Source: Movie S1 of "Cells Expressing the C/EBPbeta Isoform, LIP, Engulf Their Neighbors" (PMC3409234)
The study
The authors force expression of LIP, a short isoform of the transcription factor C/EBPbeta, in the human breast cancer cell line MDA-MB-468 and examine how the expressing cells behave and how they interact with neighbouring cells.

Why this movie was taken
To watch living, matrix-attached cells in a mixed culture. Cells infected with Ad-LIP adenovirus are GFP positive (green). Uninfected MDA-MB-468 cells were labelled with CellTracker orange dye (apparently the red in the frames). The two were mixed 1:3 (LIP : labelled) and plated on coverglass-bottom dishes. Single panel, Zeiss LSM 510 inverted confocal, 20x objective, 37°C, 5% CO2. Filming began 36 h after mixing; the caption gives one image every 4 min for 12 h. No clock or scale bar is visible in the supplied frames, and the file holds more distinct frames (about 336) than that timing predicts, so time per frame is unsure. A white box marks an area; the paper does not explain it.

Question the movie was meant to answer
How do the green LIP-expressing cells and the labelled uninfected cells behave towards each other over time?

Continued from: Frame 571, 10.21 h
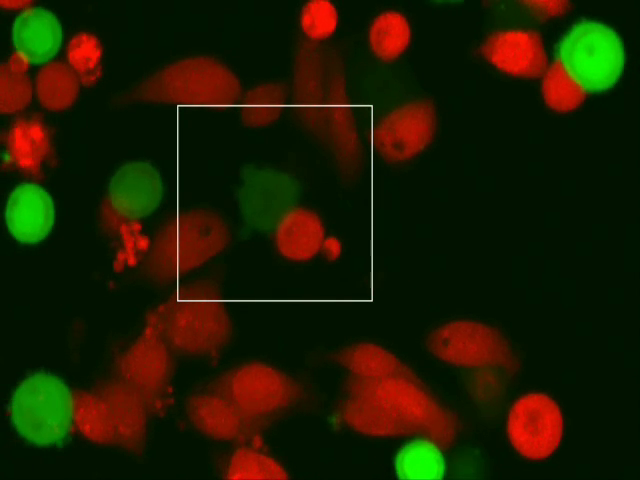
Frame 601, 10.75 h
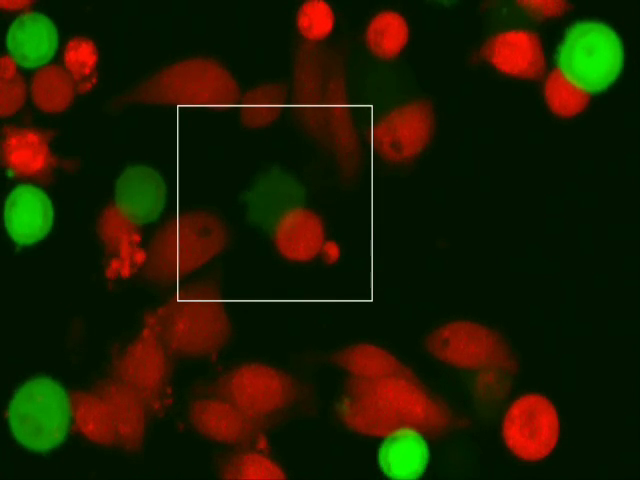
The dim LIP-expressing cell outside the box again fails to engulf its bead-bearing partner. The partner's smooth body first hides behind the GFP-positive cell's lower flank, while its beads spread into a larger cluster. In the last image the body emerges bright and almost whole, leaving only a narrow overlap. This supports rolling around a lasting adhesion, and the intact CellTracker argues against lysis.

The boxed LIP-expressing cell changes from broad and blunt to finely spiked, probably through short actin protrusions or retraction fibres. It also dims, its visible outline shrinks, and the rounded labelled cell covers more of it than at any earlier time. The GFP-positive cell is probably sliding under or over that neighbour and partly out of focus. Its GFP does not surround the labelled cell, so this is not enclosure. At the upper left, the small labelled body no longer overlaps the GFP-positive cell, so that contact was reversible too.

At the lower right, CellTracker persists as a rounded patch within the faint GFP-positive body, still a possible uptake, though stacking would look the same. The ragged cell sends a process toward the dim pair, its GFP-positive particle still at its edge.

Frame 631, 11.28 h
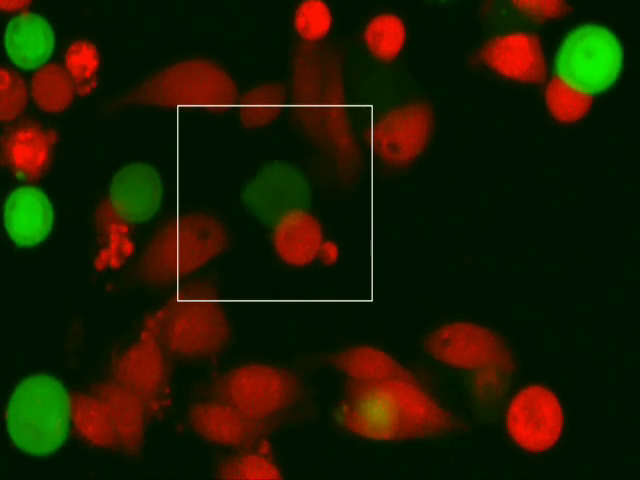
In the lower cluster, a bright LIP-expressing cell leaves the edge of its uninfected neighbour, and GFP appears within that neighbour's outline. The round GFP-positive cell overlaps the labelled cell's lower margin until 11.21 h; in the next image, about 16 min later on the label scale, it is gone from there, and a dimmer, blurred GFP patch lies over the labelled cell's body. It is probably the same cell, having rolled above or below its neighbour and partly out of focus. Entry into the labelled cell would reverse the direction I have been testing, but the blurred border and the unchanged outline of the labelled cell favour stacking.

The boxed LIP-expressing cell replaces its fine spikes with a smooth, blunt-cornered margin, probably by retracting protrusions, and encloses nothing. The bead-bearing cell's smooth body dims and slips behind the dim GFP-positive cell as the pair moves off together, again fitting rolling around an adhesion.

The ragged cell withdraws its process; its GFP-positive particle moves along its edge. At the lower right, CellTracker persists within the faint GFP-positive body, still unresolved.

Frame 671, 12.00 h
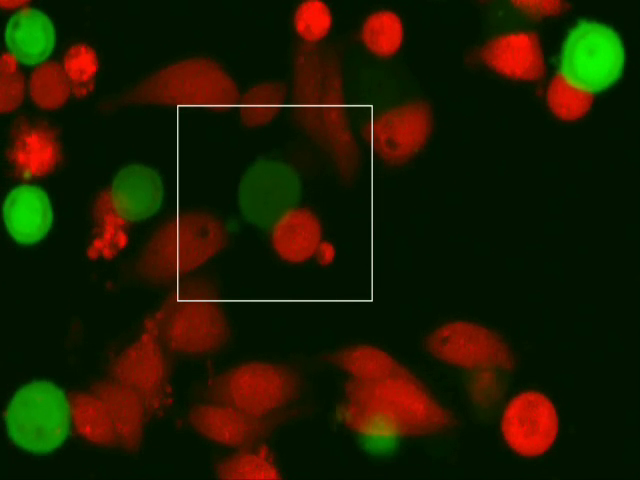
In the lower cluster, the LIP-expressing cell comes back out from its uninfected neighbour's outline, so the entry I considered last time was reversible stacking. Its GFP first becomes bright and rounded over the labelled cell, as if it had come back into focus; in the last image most of it lies outside the lower margin, blurred again, with only a narrow overlap.

The boxed LIP-expressing cell rounds into a smooth disc with a small knob, probably by cortical contraction, and still touches the rounded labelled cell, now less overlapped and not enclosing it. A small GFP-positive body sits apart from it, against the large labelled cell. This could be a shed bleb, drifting debris or the tip of a process out of focus.

The ragged cell's fringe spreads as its GFP-positive particle moves around its edge, again favouring surface attachment. The bead-bearing pair stays adherent, its overlap widening again without a closed border. At the lower right, CellTracker persists within the faint GFP-positive body, leaving uptake there unresolved. Overall, contacts last, but no engulfment is clearly completed.

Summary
LIP-expressing (GFP-positive) and uninfected (CellTracker) MDA-MB-468 cells form lasting contacts that probably combine adhesion with constant remodelling of the cell surface. The boxed LIP cell starts beside an elongated uninfected cell and spreads across its position near 1.7 h. A labelled body reappears beside it near 2.3 h and is then lost. The LIP cell alternates lobes and rounding, overlaps a two-signal body near 3.6–3.8 h without visibly keeping it, is quietest near 8.6–9.7 h, then protrudes again. By 12 h it is a rounded cell still touching the labelled cell below, with no labelled body inside.

Elsewhere, overlaps mostly form and reverse. The dim LIP cell outside the box and its bead-bearing partner stay together, overlap most at 9.4–9.7 h, and largely separate by 9.96 h.

The file holds only 45 distinct images, each held for about 16 min on the label scale. Cell rearrangement per image resembles that over about 16 min in companion Movie S2, which fits a 12 h span but does not prove it. Speeds within one step are unknown.

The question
The movie answers this partly. It shows that LIP cells touch, overlap and probe labelled cells for hours, while labelled cells also move and extend processes over LIP cells. If the authors meant to show engulfment, the best evidence is the boxed neighbour's loss by 3.04 h, a faint tint inside the LIP cell, then the two-signal body at 3.6–3.8 h. In companion Movie S3 an enclosed cell sits in a pocket where GFP falls to about 55–65% of the host's level, and is later expelled. Reappearance alone therefore does not exclude uptake. Over the boxed bodies and the bead-bearing partner, however, GFP stays at 95–110%, which favours stacking. The lower cluster's overlap reaches about 80%, but it is the vacuole-bearing tip of a labelled cell that lies outside by 6.0 h. A thick optical section could hide a pocket, so uptake is not excluded. With no depth series of these cells or GFP-only virus control, LIP's effect cannot be isolated.

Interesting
1. Several uninfected cells become tapered and spread by 6.23–12.00 h, while the bright GFP-positive cells stay mostly round. LIP may weaken matrix adhesion, or viral load may do so. I am fairly confident of the difference in shape but not of its cause. Ad-GFP controls, LIP staining and focal-adhesion imaging would test it.

2. At lower right, a labelled cell lays a lobe over a faint GFP-positive body from about 7.8 h and draws back by 9.96 h, leaving a CellTracker patch within the GFP until 12.00 h. This could be nibbling of a neighbour's process, or an overlying piece; GFP is not thinned there, so my confidence in uptake is low. Confocal stacks with membrane and lysosome markers would separate these.

3. The bead-bearing and ragged uninfected cells keep fragmented or spiky margins for 12 h yet retain CellTracker. They may be in prolonged blebbing or stalled apoptosis, possibly attracting contact. The persistence is clear; the death state is unknown. Annexin V, a caspase reporter and caspase inhibition, with unmixed labelled cells as a control, would test whether this is death and whether LIP neighbours matter.

